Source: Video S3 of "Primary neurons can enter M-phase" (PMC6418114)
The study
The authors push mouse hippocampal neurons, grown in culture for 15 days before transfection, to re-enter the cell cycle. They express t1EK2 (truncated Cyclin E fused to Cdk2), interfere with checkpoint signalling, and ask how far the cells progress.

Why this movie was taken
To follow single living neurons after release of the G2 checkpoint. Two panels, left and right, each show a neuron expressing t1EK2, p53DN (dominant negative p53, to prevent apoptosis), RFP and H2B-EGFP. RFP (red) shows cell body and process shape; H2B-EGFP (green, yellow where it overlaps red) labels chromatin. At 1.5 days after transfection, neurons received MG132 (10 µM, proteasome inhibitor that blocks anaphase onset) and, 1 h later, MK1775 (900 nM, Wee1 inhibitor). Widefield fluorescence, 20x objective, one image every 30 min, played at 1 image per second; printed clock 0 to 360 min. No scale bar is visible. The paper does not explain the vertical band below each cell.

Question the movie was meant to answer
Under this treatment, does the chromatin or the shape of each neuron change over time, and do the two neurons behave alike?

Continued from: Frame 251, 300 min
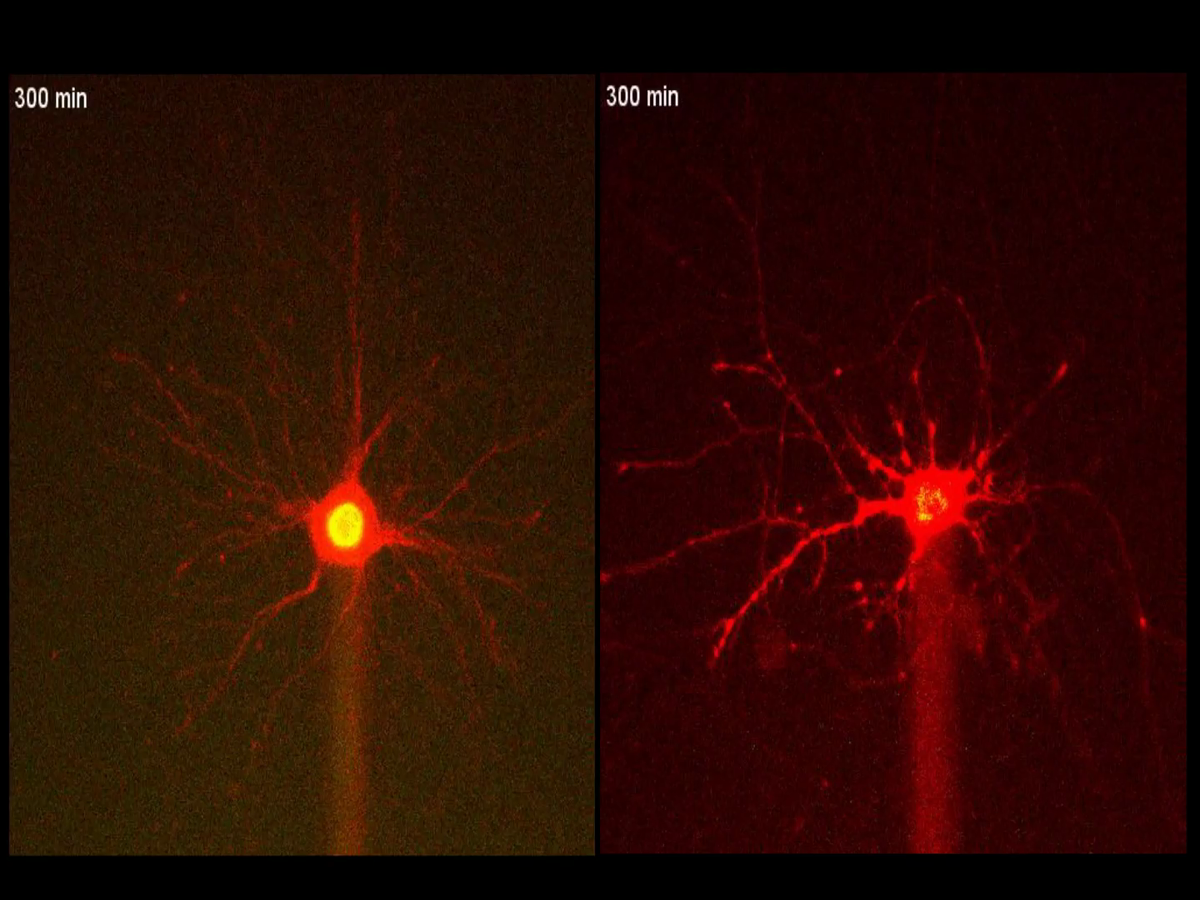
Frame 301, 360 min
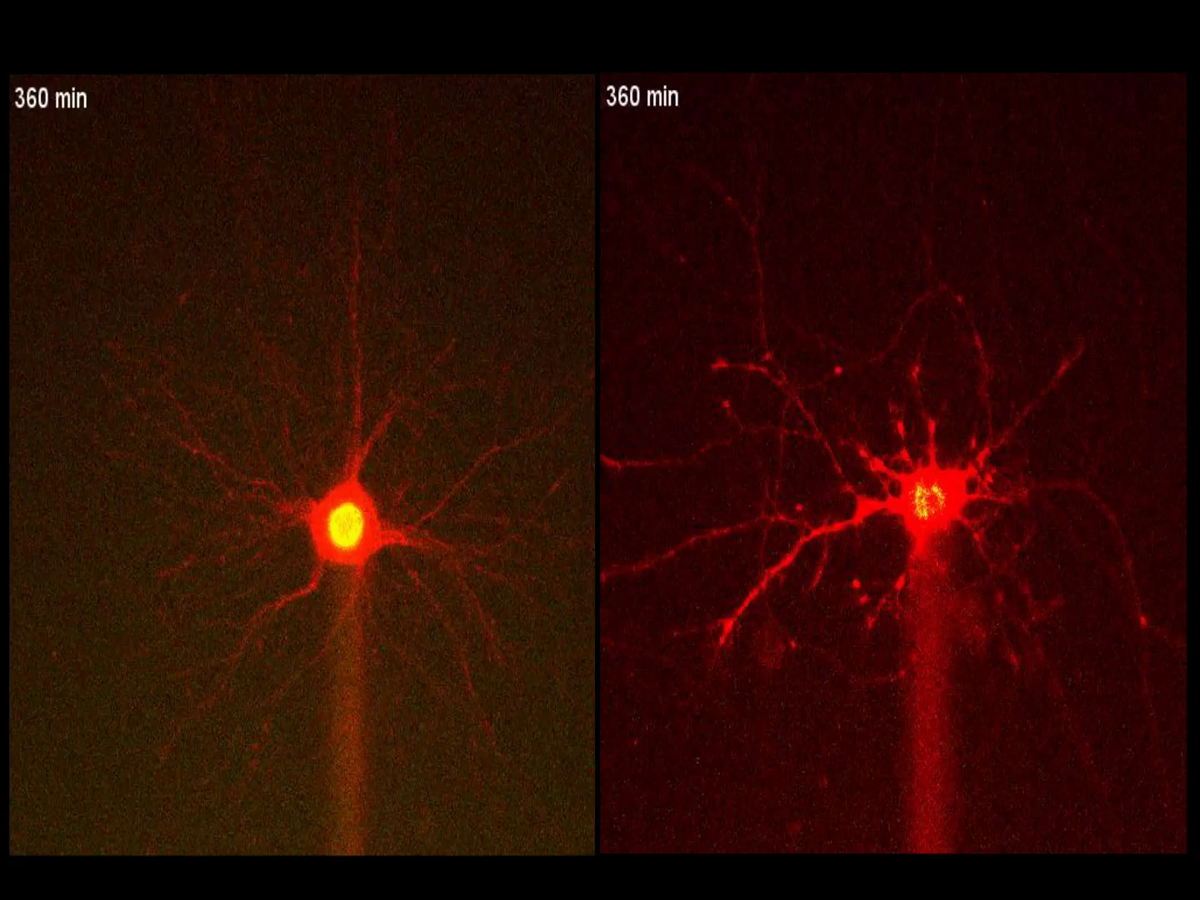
The right neuron ends the movie still in a disordered, prometaphase-like state. Its H2B-EGFP ring brightened on one side by 330 min, then became ragged, unequal clumps around a darker gap by 360 min. About four and a half hours after condensation was first seen, it shows no plate, no separation and no smooth nucleus, so chromatin condensed without organized segregation. The chromatin has not collapsed into smooth, bright, immobile balls and the soma has neither swollen further nor broken up, which argues against advanced apoptosis; slow death and a persisting envelope cannot be excluded.

Its arbor ends up divided. The dendrites above the soma are bulb-ended stubs with faint continuations and the lower dendrite is a faint thread, while the large dendrite on the opposite side still holds. One distal branch has kept extending since 300 min and the other bulb has moved only slightly, so the arbor is not withdrawing as a whole.

The left neuron keeps its smooth oval nucleus and arbor throughout. Perhaps it had not completed DNA replication or accumulated enough cyclin B, so removing Wee1's brake was not sufficient there.

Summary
Forced Cyclin E-Cdk2 activity (t1EK2) drives mature neurons back into the cell cycle, and Wee1 normally holds such cells in G2 by inhibiting Cdk1. MK1775 removes this brake, MG132 should block anaphase, and p53DN limits apoptosis.

At 0-60 min both neurons had one rounded nucleus, but the right neuron's dendrites were already thickening at their bases and fading farther out. Its H2B-EGFP became a compact clump by 90 min, roughly half to two-thirds of its former area, and an angular wedge by 120 min, probably as Cdk1-cyclin B condensed the chromosomes. From 180 to 360 min the chromatin shifted between uneven clumps and a broken ring, resembling prolonged prometaphase. Beads appeared on one dendrite at 90 min and on many by 120 min, when the soma became about a tenth larger without rounding. The thick dendrite below the soma, on the side opposite the surviving main dendrite, faded to a thread by 180 min. The left neuron kept a smooth nucleus and a branched arbor throughout.

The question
The two neurons do not behave alike. The right neuron changes both chromatin and shape: its round nucleus at 60 min is condensed by 90-120 min and still irregular at 360 min, while its arbor empties and beads. The left neuron's nucleus shrinks only about a tenth in outline over 6 h, without losing label or smoothness, and its arbor keeps its RFP. Mitotic entry is the likeliest reading for the right cell. The authors' caption likewise says that the left neuron remains in interphase and the right enters M phase. In the same study's movie of a neuron dying in M phase, chromatin collapses into bright round balls that stop moving and the soma swells by about 40%; here the chromatin stays ragged and keeps rearranging. Slow death is still not excluded, and without envelope or spindle labels prometaphase is unproven. Two treated cells, with no untreated control, cannot give a response rate or assign causes.

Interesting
1. The right neuron's condensed chromatin never forms a visible plate, although dividing cells under MG132 do align their chromosomes (PMC3149067). The neuron may lack a bipolar spindle, since centrosomes lose microtubule-organizing activity as neurons mature (PMC4947180). MK1775 may itself be responsible, since most HeLa cells released into it from G1/S failed to align (PMC5650293), or the envelope may persist. Confidence is moderate for the missing plate and low for the cause. Lamin, tubulin and centrosome labels, with phospho-histone H3 and cleaved caspase-3, and MK1775 without MG132, would separate these.

2. Cytoplasm seems to redistribute before chromatin visibly condenses: dendrite bases fill and distal arms fade by 30-60 min, then dendrites near the soma lose about a third of their RFP between 60 and 120 min. Cdk1-cyclin B lowers interphase microtubule stability in prophase in human cells (PMC5778756), so it may act on dendrites early and unevenly. The left neuron's intact arbor argues against uniform drug toxicity, but sensitivity could differ between cells. Confidence is high for the thinning and beading, moderate for the order and low for mechanism. Live tubulin imaging with a Cdk1 inhibitor, and MG132 alone, would test this.

3. While dendrites near the soma stay thinned, two distal tips of the right neuron move outward from 180 min, by roughly a third to a half of a soma width in about three hours. Distal microtubules or actin may stay functional, or cytoplasm may simply be pushed into the tips. Confidence is moderate for the movement and low for the cause. Labelled actin and microtubule plus ends at shorter intervals would tell.

